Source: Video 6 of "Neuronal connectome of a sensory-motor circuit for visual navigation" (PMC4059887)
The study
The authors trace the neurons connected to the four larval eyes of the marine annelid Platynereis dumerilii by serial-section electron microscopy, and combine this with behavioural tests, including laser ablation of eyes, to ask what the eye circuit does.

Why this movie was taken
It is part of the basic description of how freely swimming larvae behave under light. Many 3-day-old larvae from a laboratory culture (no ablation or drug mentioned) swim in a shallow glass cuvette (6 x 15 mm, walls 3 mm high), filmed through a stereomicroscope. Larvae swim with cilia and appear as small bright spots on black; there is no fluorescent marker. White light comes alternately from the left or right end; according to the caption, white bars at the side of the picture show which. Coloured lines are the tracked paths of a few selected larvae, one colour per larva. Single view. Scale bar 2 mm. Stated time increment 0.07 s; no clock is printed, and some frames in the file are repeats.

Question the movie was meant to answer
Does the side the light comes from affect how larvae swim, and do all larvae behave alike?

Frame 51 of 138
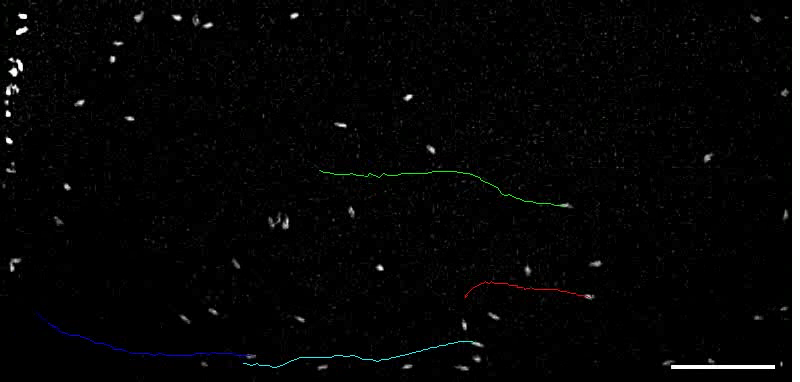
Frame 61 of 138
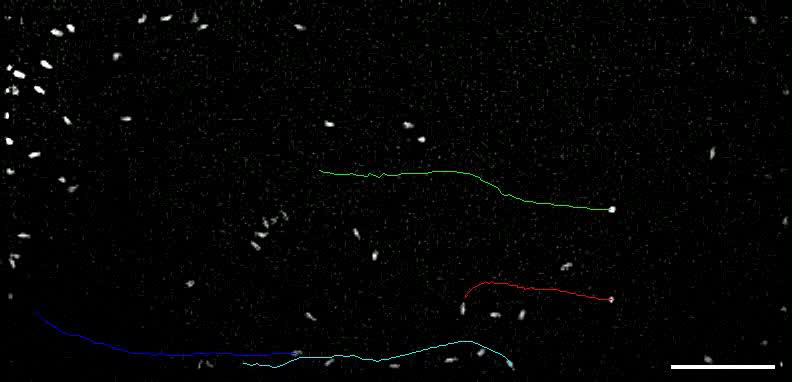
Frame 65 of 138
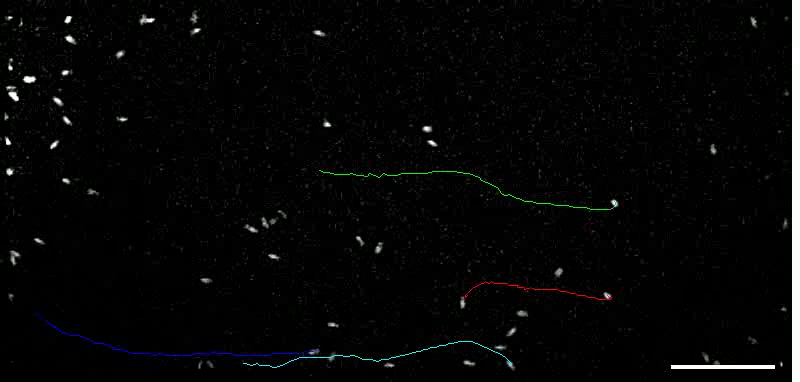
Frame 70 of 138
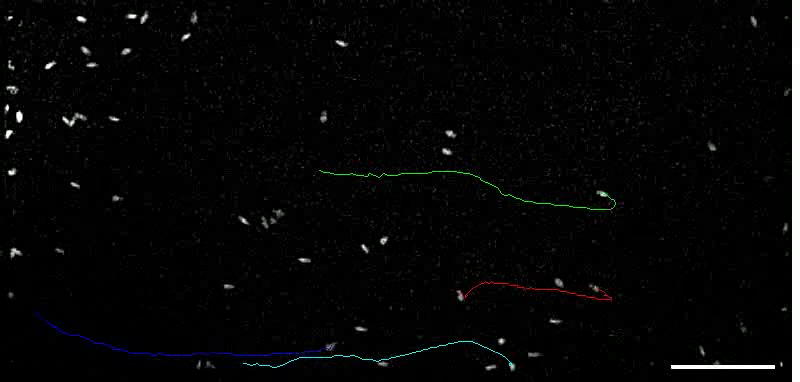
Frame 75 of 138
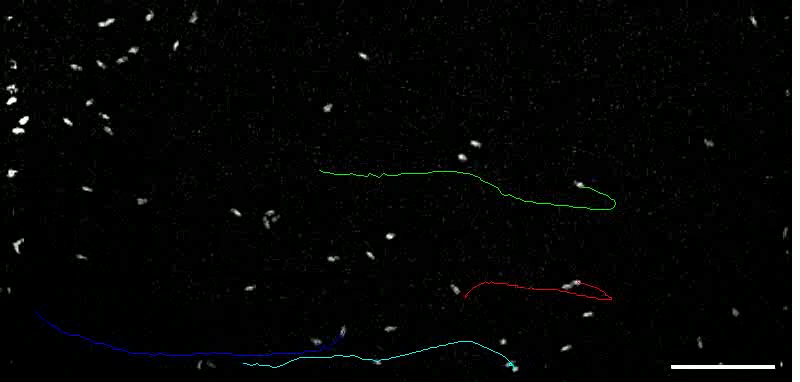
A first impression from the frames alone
Opposite phototactic signs coexist, and individuals mostly keep their sign through a light reversal. Seen: all four tracked larvae swam away from the left light and turned to swim away from the right light, while most neighbours reversed the other way. Opposite headings occur within a body length or two, at similar speeds (about 1 mm/s at the stated interval). Inference: sign is an individual property lasting at least several seconds and is set in steering, not ciliary thrust. The background gives no reason why siblings of one age under one light should differ. Stage, feeding or light history, or a bistable eye circuit, could each produce it.

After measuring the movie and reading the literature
Light-seeking and light-avoiding worm larvae swim side by side
When the light moved to the other end of the dish, 15 of 16 larvae with a clear course turned round (ten that swim toward light and five that swim away from it), so these kept their own preference through that single change.

Two tests the claim needs cannot be run on this movie: many switches on the same larvae, and a dark control. There is one switch, from left light to right light at frame 51, where the image background also steps.

The observation itself holds. I re-tracked the whole field, because the caption says the coloured larvae were chosen as negatively phototactic examples; their four-out-of-four agreement is no evidence of consistency. At a 50 px criterion, 15 of 16 scorable larvae kept their sign: ten swam toward each light, five away from each, and one kept going left (Fisher p=0.0014). A further 22 tracks had no clear heading on one or both sides. A sham switch shows that the reversals belong to the light: 0 of 22 larvae reversed between the two halves before it and 1 of 21 late after it, against 14 of 16 across it. Opposite swimmers passed within 0.24-0.39 mm in projection, which a shared current cannot explain.

The avoider side is thin. Two of the five were author-marked and two are weak, one hugging a wall and one swimming mostly across the dish. Dropping either pair leaves p=0.011; dropping both leaves one avoider and p=0.17. Two larvae drifted left throughout, one avoider stayed at the wall beside the new light, and one larva reversed under constant light. Avoiders lie mostly in the lower half, but retention also holds among lower-half larvae alone (p=0.008); depth is unmeasured. For the avoiders, a U-turn triggered by any light change is still open. Speeds did not differ detectably (p=0.29), with only three avoiders, so steering rather than thrust is plausible but untested.

What is seen is that sign persisted across one reversal, for seconds. A lasting individual property is not shown, and the authors report that some immobilised or eye-ablated larvae switched response on repeated stimulation.

Most of this is in the source paper. It reports mixed behaviour and suggests that sign may switch at the motorneurons, since Schnörkel interneurons reach both body sides. Figure 6 and its two supplements use population indices or pool the signs, so only the per-larva count is added. A later paper says larvae are exclusively positive until 72 h, so a mixed batch at three days is expected; that this transition is the cause is my inference. Individual consistency of phototactic sign has been tested over many trials in Drosophila.

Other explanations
1. Author selection of the coloured tracks. True of those four (caption). The association survives without red and blue (p=0.011) but not without the weak avoiders too (p=0.17). As sole cause: 10%.
2. Water circulation. Against: neighbours oppose each other within 0.24-0.39 mm and both streams reverse only at the switch. Layered counterflow is not strictly excluded in a single view of a 3 mm deep dish. 3%.
3. Place or depth sets sign. For: avoiders 11, 32, 42 and 50 are in the lower half. Against: the positions do not differ significantly (p=0.44; p=0.16 for 32, 42, 50), and within the lower half alone 5 seekers and 4 avoiders keep sign (p=0.008; p=0.018 with only 32, 42, 50). Depth unmeasured. 12% as a contributor.
4. Spontaneous turning. Against: 0 of 22 and 1 of 21 reversals at sham switches. 2%.
5. Any light change triggers a U-turn, whatever the heading. Would give the same table. Against: headings before the switch are already skewed to the light (16 left, 5 right, p=0.027). That speaks for seekers; for the few avoiders it stays open without more switches. 12%.
6. Fixed sibling difference. Compatible, untested; 15%.

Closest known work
Nearest: PMC4059887 (source; opened). Same: coexistence of signs, four example reversals, a circuit proposal. Left as new: only the per-larva count across one switch.
PMC8389364 (Drosophila; opened): photopositive and photonegative subgroups retested at 3 h split alike, but extreme first-choice series predict later choices. Same question of individual sign, many trials; other animal and timescale.
PMC8085305 (Drosophila; opened): inter-individual phototactic variability, serotonin.
PMC6019069 (Platynereis; opened): exclusively positive until 72 h, citing Randel 2014.
PMC4477197 (Platynereis; opened): eye circuit highly stereotyped between two larvae; sign not tested.
PMC3687135 (Platynereis; opened): positive phototaxis of early larvae.
PMC11014542 (Hydractinia; opened) and PMC13641892 (Platynereis; opened): no per-larva sign retention in the passages read.

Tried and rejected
First tracker fragmented paths; replaced. Automatic overlay reading for green and cyan gave stray coordinates; those two are by eye. Track 18 fused with the green overlay and was dropped. No exact repeated frames in the decoded file. Brightness as depth proxy overlaps (seekers 158-247, avoiders 131-213) and is confounded by light side. Ids 8 and 39 may be non-responders or sign-switchers; undecided. The strictest avoider test (id 42 only) came out non-significant, p=0.17. Nine searches found no per-larva count of sign retention in Platynereis; that is a limit of the searches, not proof.

